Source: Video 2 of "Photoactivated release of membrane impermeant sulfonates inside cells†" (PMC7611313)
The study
The authors attach light-sensitive nitrobenzyl-type caging groups (TFNB) to the two sulfonates of sulforhodamine B, a red fluorescent dye that does not cross cell membranes by itself. They test whether the neutral caged dye (BCSR 2, diester 2) can be used to deliver the sulfonate into cultured cells, and how it responds to light. Such cages are usually removed with UV light.

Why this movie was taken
It follows a field of living HEK 293T cells loaded with 100 nM diester 2 while they are excited with 555 nm light, the rhodamine imaging wavelength. Single greyscale wide-field fluorescence channel, 100x objective; grey level is rhodamine fluorescence from the dye, caged or uncaged. There is no separate marker for any organelle in this movie. The printed clock (h:min:s:ms) runs from 0 to 3 min 14.8 s. Scale bar 10 µm.

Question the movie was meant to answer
Does the intensity or distribution of the dye fluorescence in the cells change during exposure to 555 nm light, and if so where and when?

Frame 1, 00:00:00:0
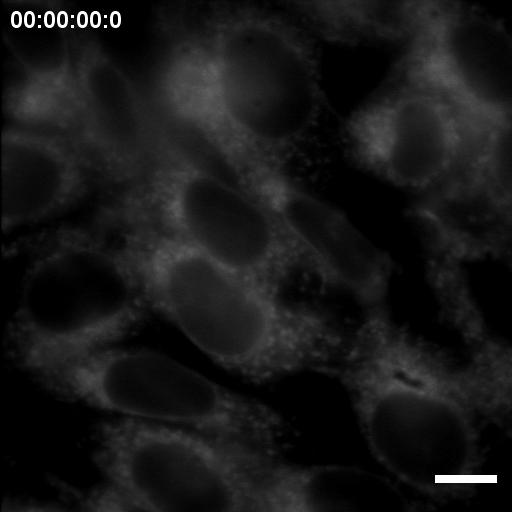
These HEK 293T cells have been loaded with a rhodamine whose two sulfonates are masked as photolabile esters. Free sulforhodamine B is kept out by the plasma membrane. The masked diester should cross the lipid bilayer, and losing its cages would restore the sulfonates and leave a polar dye trapped inside. Nitrobenzyl groups often quench a nearby fluorophore, so uncaging could also brighten the dye. These cages normally need UV, so the experiment asks whether 555 nm light alone changes the dye's brightness or location.

At the start the dye is already inside the cells but glows only dimly, and the cell-free gaps are nearly black. It occupies the cytoplasm as a fine, grainy haze, strongest beside the nuclei where the cell is thick and organelles crowd together. The oval nuclei are darker, some with a faint rim, and part of their grey is probably out-of-focus cytoplasm. This pattern suggests binding to internal membranes, perhaps ER, nuclear envelope and mitochondria; the rhodamine core carries a delocalised positive charge that could draw the esterified dye into energised mitochondria. Without an organelle marker, those assignments remain guesses. The dimness fits a quenched caged dye, but low loading at 100 nM would look the same.

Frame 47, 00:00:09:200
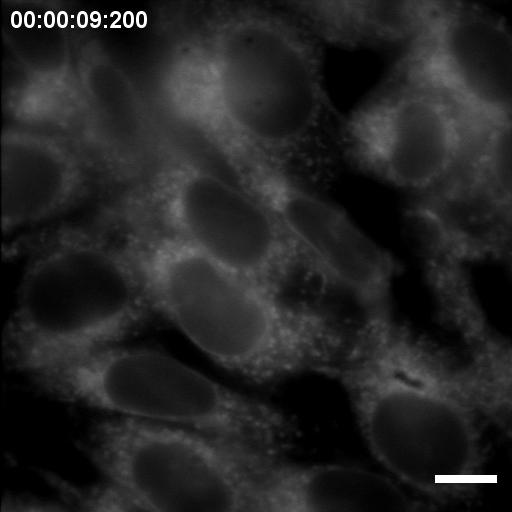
The dye inside the cells is already turning on strongly under 555 nm light: the cytoplasm brightens by about half in nine seconds, the opposite of what bleaching alone would do. Every cell in the field takes part, while the cell-free gaps stay black. The likeliest reading is that caged dye is losing quenching nitrobenzyl groups, although an intensity rise alone cannot prove that bond cleavage. Continued uptake or lamp warm-up could also contribute.

The perinuclear cytoplasm and its fine grains brighten where they already stood out, so much of the dye is lighting up in place. The nuclei gain almost as much as the cytoplasm, though, and because they started dimmer, their contrast with it falls. Freed, soluble sulforhodamine could pass through nuclear pores within seconds, but brighter out-of-focus cytoplasm above and below each nucleus would look similar. There is no blebbing or rounding to suggest acute phototoxicity.

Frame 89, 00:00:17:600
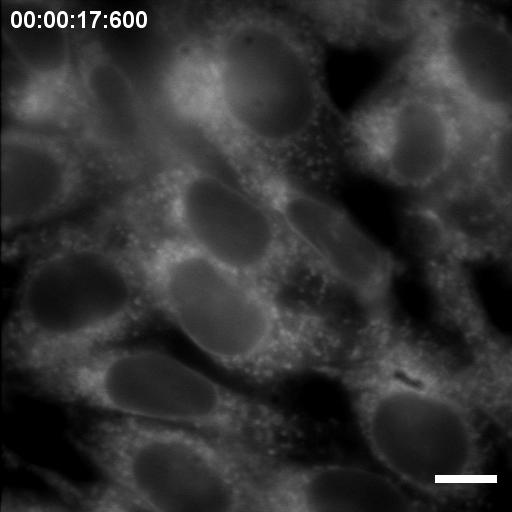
The dye in these HEK 293T cells keeps gaining fluorescence at a nearly constant, fast rate under 555 nm light: the cytoplasm brightens by roughly a third in just over eight seconds, with no jump. Every cell takes part, and the largest gains are in the thick perinuclear cytoplasm. This still fits unquenching of dye already loaded, probably by loss of cages. Nuclear outlines and cytoplasmic grains stay equally sharp, which makes focus drift a weak explanation, but a slowly strengthening lamp would also raise all regions together.

The nuclei rise almost as steeply as the cytoplasm and still look darker than it in most cells. The gain therefore does not simply scale with the dye already present, as it would if all of it lit up in place. Either some freed dye is already reaching nuclei, or out-of-focus cytoplasm adds light over them. The grains persist, so another part of the glowing dye is still held on membranes or inside organelles, perhaps with only one cage removed. The cells keep their shape.

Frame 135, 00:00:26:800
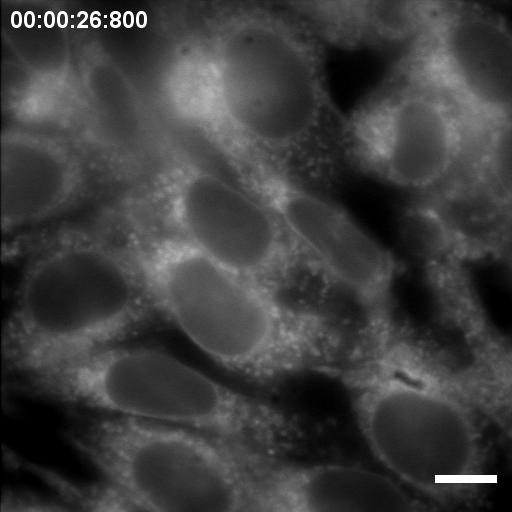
The dye keeps gaining fluorescence at about the same brisk pace, again in every cell. The cytoplasm is now two to three times as bright as at the start, and bleaching, if present, is being outpaced. A single photochemical step should slow as soon as it begins to use up its substrate. The steady early rise could instead mean that both cages must come off in turn before the dye is fully bright, but that is a guess, and a strengthening lamp would also do it.

In the thin cytoplasm beside the large upper nucleus, the dye sits in separate small bodies that shift slightly relative to one another while the nucleus stays put. This suggests mobile organelles such as vesicles or small mitochondria, in cells alive enough to jostle them. The dye stays concentrated in these bodies, so there is no wholesale release from them. The nuclei, however, brighten by nearly a third in these nine seconds, slightly more in proportion than the cytoplasm. They remain darker than the adjacent cytoplasm in most cells, so some soluble dye inside them is possible, with blur as the alternative.

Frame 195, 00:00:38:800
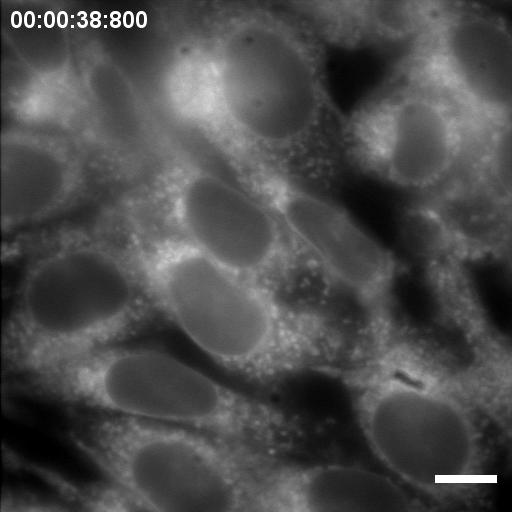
The dye still gains fluorescence under 555 nm light, but the rise has begun to slow: the cytoplasm adds about a fifth over these 12 seconds, at roughly three quarters of its earlier rate. A shrinking supply of caged dye would do this. The absolute gain is largest in the organelle-rich mass beside the large upper nucleus, yet it is substantial in every cell. The cell-free gaps lift only a little, probably from out-of-focus glow.

The small dye-containing bodies now stand out more clearly in the thin cytoplasm. In the dark pocket beside the elongated central nucleus, discrete spots that were faintly visible from the start have brightened, rearranged and been joined by a larger bright body at the pocket's edge. They could be vesicles, lysosomes or small mitochondria, but their shape alone cannot decide.

The nuclei rise by nearly a quarter, slightly more in proportion than the cytoplasm, and most remain darker than their perinuclear cytoplasm. That leaves room for some freely diffusing dye but argues against release of the whole pool so far. Cell shapes and nuclear outlines are unchanged, so the cells show no visible sign of acute photodamage.

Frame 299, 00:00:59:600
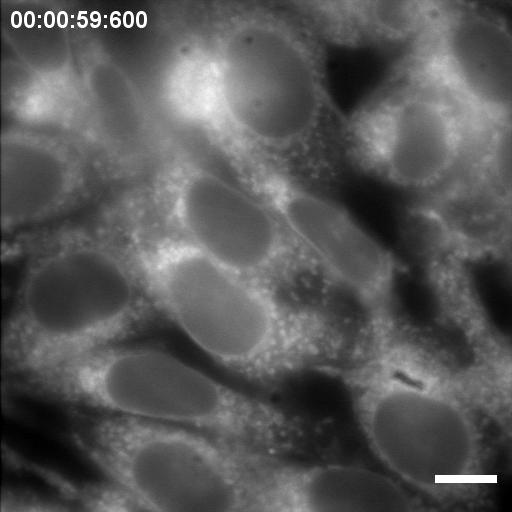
The dye's fluorescence is now rising much more slowly: the cytoplasm gains about 15% over these 21 seconds, at around half the previous rate, with no burst and no net bleaching after a minute. The thick organelle mass beside the large upper nucleus still gains most, while the cell-free gaps lift only faintly. This fits a caged pool that is being used up.

A smooth haze between the grains and over the nuclei has also risen, and the nuclei gain nearly 20%, now clearly ahead of the cytoplasm in proportion. Some dye may be leaving membranes for the cytosol and nucleus, as freed sulforhodamine should, although blur from the brightening thick cytoplasm could contribute. Nuclei still have sharp edges and most remain darker than their perinuclear cytoplasm, so dye has not evened out across the cell.

In the pocket beside the elongated nucleus, the discrete bright bodies are still distinct but have changed places, so organelles there are moving as well as brightening. Cell shapes are unchanged.

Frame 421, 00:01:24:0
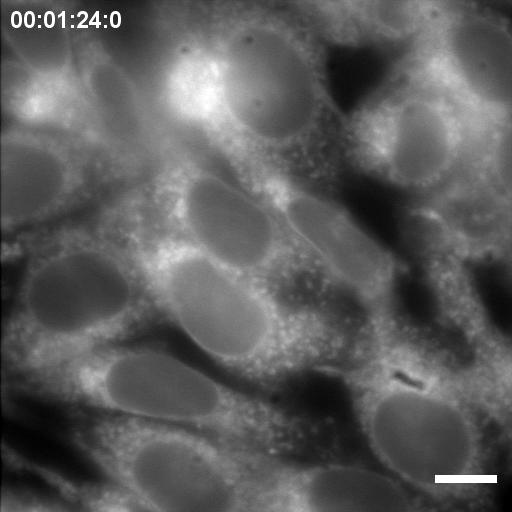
The cytoplasm is now reaching its maximum: it gains only about 5% over these 24 seconds. The nuclei gain about 9%, twice as much in proportion, so the dye signal is starting to shift toward the nucleus as well as rise. The slowing cytoplasmic gain could mean fewer cages left to lose, or bleaching or outflow of dye that offsets more of it. The brightest perinuclear mass is nearing the display's white limit and may hide some of its gain.

The haze in the upper-left cells rises slightly, and the cytoplasmic grains, which had been gaining contrast, now begin to look softer. Escape of freed dye from membranes into cytosol and nucleus would do both. Blur from thick cytoplasm is a weaker explanation than before, because the cell-free gaps barely brighten while the nuclei do. Most nuclei are still darker than their perinuclear cytoplasm, but the lower central one now matches the grainy cytoplasm beside it.

Small dye-containing bodies keep rearranging in the pocket beside the elongated nucleus, and the cells keep their shape, with no visible acute photodamage.

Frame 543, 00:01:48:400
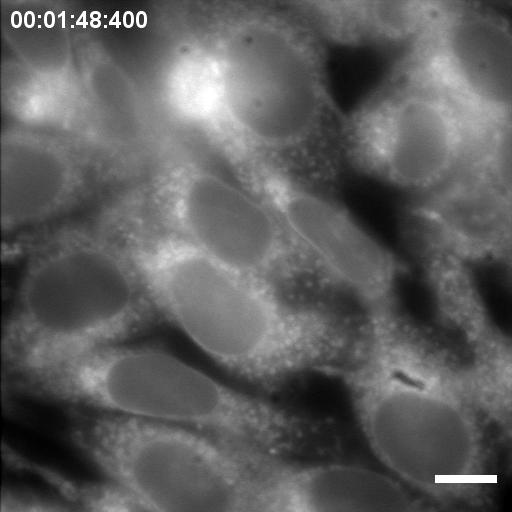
The dye is now redistributing rather than simply brightening. Over these 24 seconds the cytoplasm as a whole is flat, and its grainy regions begin to dim by a percent or two, while every nucleus keeps gaining, by about 5% on average. Field brightness therefore nearly levels off although nuclear dye signal is still rising. This fits freed sulforhodamine leaving membranes or organelles and entering the nuclei; bleaching of the bound dye could explain the dimming grains but not the brightening nuclei. Continued uncaging inside the nuclei could add to their rise.

The grains persist, so some glowing dye is still held on membranes or in organelles, but their contrast is falling. In the cytoplasm beside the paired central nuclei, these small bodies keep shuffling locally without streaming in one direction, which suggests live organelle motion. Around the narrow upper-left nucleus, cytoplasm and nucleus now blend more because the nucleus is catching up, though some defocus there cannot be excluded.

The lower central nucleus is evenly lit and now outshines the grainy cytoplasm beside it, as a soluble dye inside it would. Cell shapes remain stable.

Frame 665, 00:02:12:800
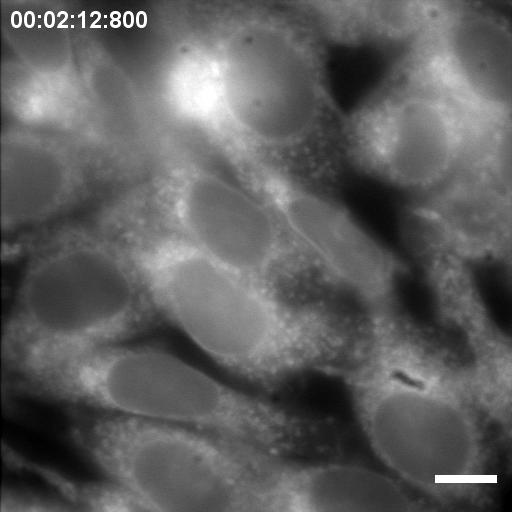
The dye keeps shifting toward the nuclei while its total fluorescence stays almost flat. Over another 24 seconds of 555 nm light, the nuclei gain about 4%, whereas the cytoplasm as a whole does not change and several grain-rich regions dim by 2 to 3%. The flat total thus hides two opposite trends. Lamp warm-up or uptake alone would raise both compartments, so transfer of freed, polar dye from organelles or membranes into nucleoplasm is the better reading, with bleaching of bound dye a possible contributor to the loss.

The perinuclear organelle masses remain brightest, and most nuclei are still darker than the cytoplasm right beside them, but the difference is shrinking. Cytoplasmic grains look softer and several nuclear edges fade. A small focus change could contribute, yet the dye-poor slit beside the lower right nucleus stays sharp and that nucleus's border loses contrast without widening, as expected if dye is evening out across the nuclear envelope.

Beside the paired central nuclei, the small dye-containing bodies keep changing their arrangement while the nuclei barely move. This local motion and the stable cell shapes give no sign of acute photodamage.

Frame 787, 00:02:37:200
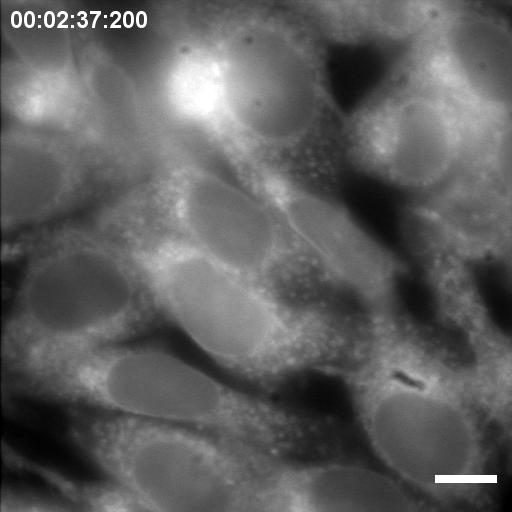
The nuclei go on filling with fluorescent dye: over another 24 seconds of 555 nm light they gain about 3%, while grain-rich cytoplasm loses 2 to 3% and the field as a whole barely changes. On average the nuclei have now reached the brightness of the surrounding cytoplasm, having started at about two thirds of it. A steady loss from grains matched by a steady rise in nuclei fits slow release of soluble dye from membranes or organelles. Bleaching may take part of the grain signal, but it is not strong enough to dim the cells overall.

The nuclei do not reach the same level. The lower central nucleus now outshines the grainy cytoplasm at its side, while the nucleus to its left, though also rising, remains about half as bright, so dye load or cell thickness probably differs between cells. Discrete dye-bearing bodies remain distinct in the thin cytoplasm below the large upper nucleus, arguing against complete emptying of organelles. They still shift locally, and the cells keep their shape, with no visible acute photodamage.

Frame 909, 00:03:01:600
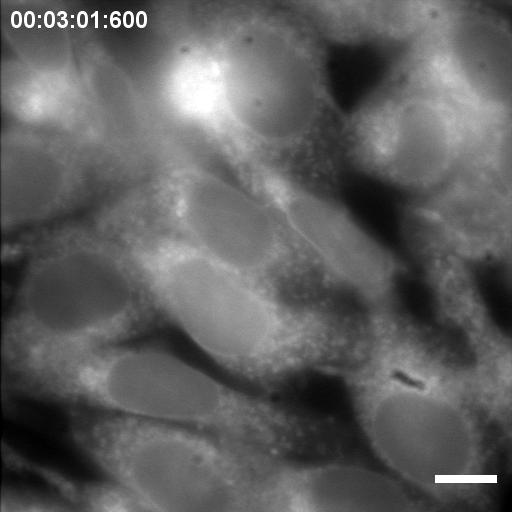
The slow transfer of dye signal to the nuclei continues after three minutes of 555 nm light: nuclei gain nearly 3% more, grain-rich cytoplasm loses 1 to 2%, and total fluorescence is flat. Averaged over the field, the nuclei are now slightly brighter than the cytoplasm. Masked sulfonates that lose their charge-hiding groups inside cells are known to yield dyes that spread evenly and enter the nucleus, unlike uncharged relatives that stain membranes and are excluded from it (PMC9305936). The change here fits that switch from membrane-bound to soluble dye.

The perinuclear masses stay brightest, and the lower central nucleus remains far brighter than the nucleus to its left. The small bodies in the thin cytoplasm below the large upper nucleus are less distinct, and edges of several upper nuclei have faded. Loss of dye from the bodies and gain in the nuclei would produce both; slight defocus may add to it locally, but the sharp slit beside the lower right nucleus argues against field-wide defocus. Grains beside the lower central nucleus persist and still rearrange around a nearly stationary nucleus, and the cells keep their shape, with no visible acute photodamage.

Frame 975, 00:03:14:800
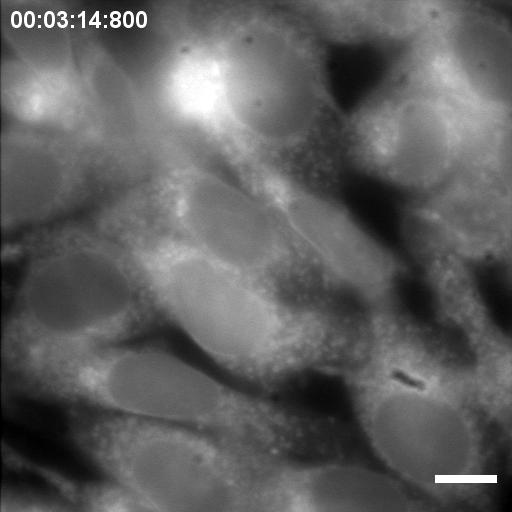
The dye holds its overall plateau to the end of the movie: over the last 13 seconds the nuclei gain only about 1% and the cytoplasm is flat within fluctuations. The thick perinuclear masses stay brightest and the lower central nucleus remains evenly lit. The grains beside the paired central nuclei still shuffle locally, while the nuclei and cell outlines barely move.

Across the whole exposure, the dye did two things. It first brightened in every cell, reaching nine tenths of its cytoplasmic maximum within about 55 seconds, which fits loss of quenching cages. The nuclei lagged and kept rising to the end, while from about a minute and a half onward the grainy cytoplasm dimmed and its grains faded. Polar dye freed from membranes or organelles and spreading through cytosol and nucleus is the best explanation, though bleaching of bound dye may add to the late loss. Persistent grains suggest that a fraction stays bound. The movie alone cannot prove uncaging by 555 nm light: loaded cells kept dark between brief exposures would be needed to exclude continued uptake or light-independent cage loss.

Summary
The neutral diester should cross the membrane of HEK 293T cells; losing its nitrobenzyl groups would restore polar sulfonates and probably relieve quenching. At 0 s the dye is already inside, dim and grainy, concentrated in perinuclear cytoplasm. Under 555 nm light every cell brightens, about fourfold over the field (a clipped black level may inflate this). The rise is steepest and nearly constant for about 30 s and 95% complete by 1 min 24 s. Total fluorescence then stays almost flat to 3 min 14.8 s.

That plateau hides a redistribution. The cytoplasm reaches 90% of its maximum by about 54 s; the nuclei need about two minutes and are still rising at the end. After 1 min 24 s the nuclei gain about 18% while grain-rich cytoplasm dims by 5 to 10% and its grains lose contrast. Mean nucleus-to-cytoplasm ratio climbs from about 0.65 to 1.05. This fits freed, soluble dye leaving membranes or organelles and spreading through cytosol and nucleus. The grains rearrange locally and the cells keep their shape.

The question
Intensity: yes, in every cell, fastest from 0 to about 30 s, slower to 1 min 24 s, then near-flat overall. The brightest perinuclear mass reaches display white, so its late gain is hidden.

Distribution: yes. Signal becomes progressively more even between nucleus and cytoplasm from the first seconds, and after 1 min 24 s the two move in opposite directions. Wide-field blur adds light over nuclei, but it does not explain the late rise: cell-free gaps stop brightening, the difference follows nuclear outlines, and a dye-poor slit stays sharp. In the companion single-cell movie the nucleus also keeps brightening for five minutes. In other cells, unmasked sulfonated dyes fill the nucleus, whereas uncharged relatives stain membranes and are excluded from it (PMC9305936).

Cause: not shown by this movie alone. Gradual brightening fits uncaging by 555 nm light. In a companion movie, loaded cells outside the exposed field look much dimmer when first viewed and the exposed field is still bright on return, which argues against lamp warm-up, general uptake or light-independent cage loss as the main cause. Bond cleavage itself is not measured.

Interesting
1. Nuclei differ in signal: the lower central nucleus comes to outshine the grainy cytoplasm beside it, while the one to its left stays about half as bright, although both rise to the end. The cells may differ in uptake, uncaging or thickness. The difference is certain, its cause is not. Confocal sections with a nuclear stain, plus photobleaching inside the nucleus, would test for soluble nuclear dye.

2. A dye-poor slit about 4 to 5 µm long persists beside the lower right nucleus and stays sharp while nuclear edges fade. It could be a gap between cells, a membrane fold or an inclusion; I am unsure which. A membrane dye and extracellular dextran would separate these. Its sharpness also suggests that the fading edges reflect dye evening out more than uniform defocus.

3. Grains persist and move to the end but fade from about one minute on, so some dye probably stays in organelles, perhaps half-uncaged or trapped after release there, while another part leaves or bleaches. Confidence is moderate for retention, low for identity. Mitochondrial, lysosomal and ER markers, with mass spectrometry of cell extracts, would test this.

